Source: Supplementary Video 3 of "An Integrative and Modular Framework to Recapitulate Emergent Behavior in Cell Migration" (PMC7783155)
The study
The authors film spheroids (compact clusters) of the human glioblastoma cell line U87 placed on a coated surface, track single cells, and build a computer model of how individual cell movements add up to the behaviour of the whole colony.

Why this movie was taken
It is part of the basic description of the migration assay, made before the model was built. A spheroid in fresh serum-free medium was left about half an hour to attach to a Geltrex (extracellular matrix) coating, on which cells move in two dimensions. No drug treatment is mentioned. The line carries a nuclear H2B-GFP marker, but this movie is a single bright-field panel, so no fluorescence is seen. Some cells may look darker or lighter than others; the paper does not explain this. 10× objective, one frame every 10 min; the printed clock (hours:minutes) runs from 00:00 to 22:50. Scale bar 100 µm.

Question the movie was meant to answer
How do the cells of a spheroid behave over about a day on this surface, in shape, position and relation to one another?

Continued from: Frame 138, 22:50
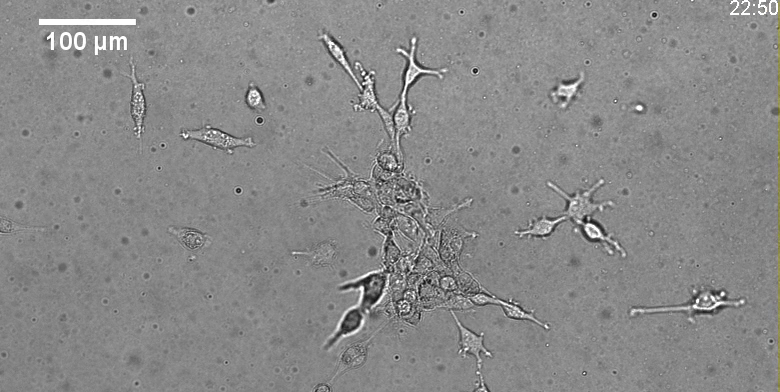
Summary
U87 cells in this spheroid are pulled between holding their neighbours and gripping matrix, probably through cadherin- and integrin-type adhesions respectively. At 00:00 an approximately 80 µm cluster of rounded cells had just begun extending processes. By 03:00 rim cells had polarised and crawled outward, stretching the colony to about 250 µm. As cells moved out, the matrix moved in: specks 100–200 µm from the colony's centre were drawn inward about 25 µm by 07:10, then much more slowly. Core cells flattened as space opened, although some rounded again. Cells advanced mostly as linked chains. The leading group hung on one tether at 06:40, which failed between 08:30 and 08:40, and the four freed cells then separated stepwise until about 15:00. A second group lost its core link by 18:40 and later split. One cell rounded near 07:10 and produced two daughters by 08:40, so division contributes, though hidden cells also surfaced. Single cells alternated between crawling, sudden rear release, rounding and repolarising. By 22:50 isolated cells surrounded an open, flattened core, and contacts had recaptured some cells. Actin protrusion and myosin contraction are the likely drivers; neither molecule was imaged, but the matrix movement shows a net inward pull.

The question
The movie answers this clearly in description, partly in mechanism. Cells change from round and packed (00:00) to spindle-shaped or branched at the rim (06:40), while the core stays rounded for hours and is largely flattened by 22:50. Position changes outward overall but unevenly, with stalls, reversals and sideways travel. Relations shift from cohesion to tethered chains (06:40), detached groups (08:40), stretched pairs (14:40), and single cells or small clusters (22:50), with repeated recontact. One spheroid cannot show how typical this is. Bright-field cannot identify the adhesions or resolve overlapping cells, and cells crossing the field's edge make late dispersal incomplete.

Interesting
First, thin links held cells together across long distances: one pair stretched from about 65 to 110 µm apart by 14:40 on a strand that lasted about four hours. It could be an adherent trailing process, or a connection resembling tumour microtubes, which are 1–2 µm wide and persist for hours to days [PMC7226329]. The stretching is clear, the identity uncertain. Membrane and cadherin labels, with laser cutting, would test structure and tension.

Second, the system carries tension in both matrix and cell links. The matrix was drawn in at roughly 3 µm per hour for the first seven hours, and when the tether failed, the spindle cell behind it recoiled about 55 µm in ten minutes. I am confident of the displacements, moderately of the cause: traction by crawling cells fits, but in collagen-embedded glioblastoma spheroids surface tension and fluid flow also contract the matrix [PMC11069407]. Traction-force imaging with and without blebbistatin, at shorter intervals, would test this.

Third, detached cells sometimes regained contact, as when a process from the core's flank met a small triangular cell by 22:20. This could be chance or attraction by secreted or contact cues. Recontact is fairly secure; attraction is a guess. Tracking H2B-GFP nuclei against a random-walk model, with membrane labels to score contacts and medium exchange to disrupt gradients, would separate these.

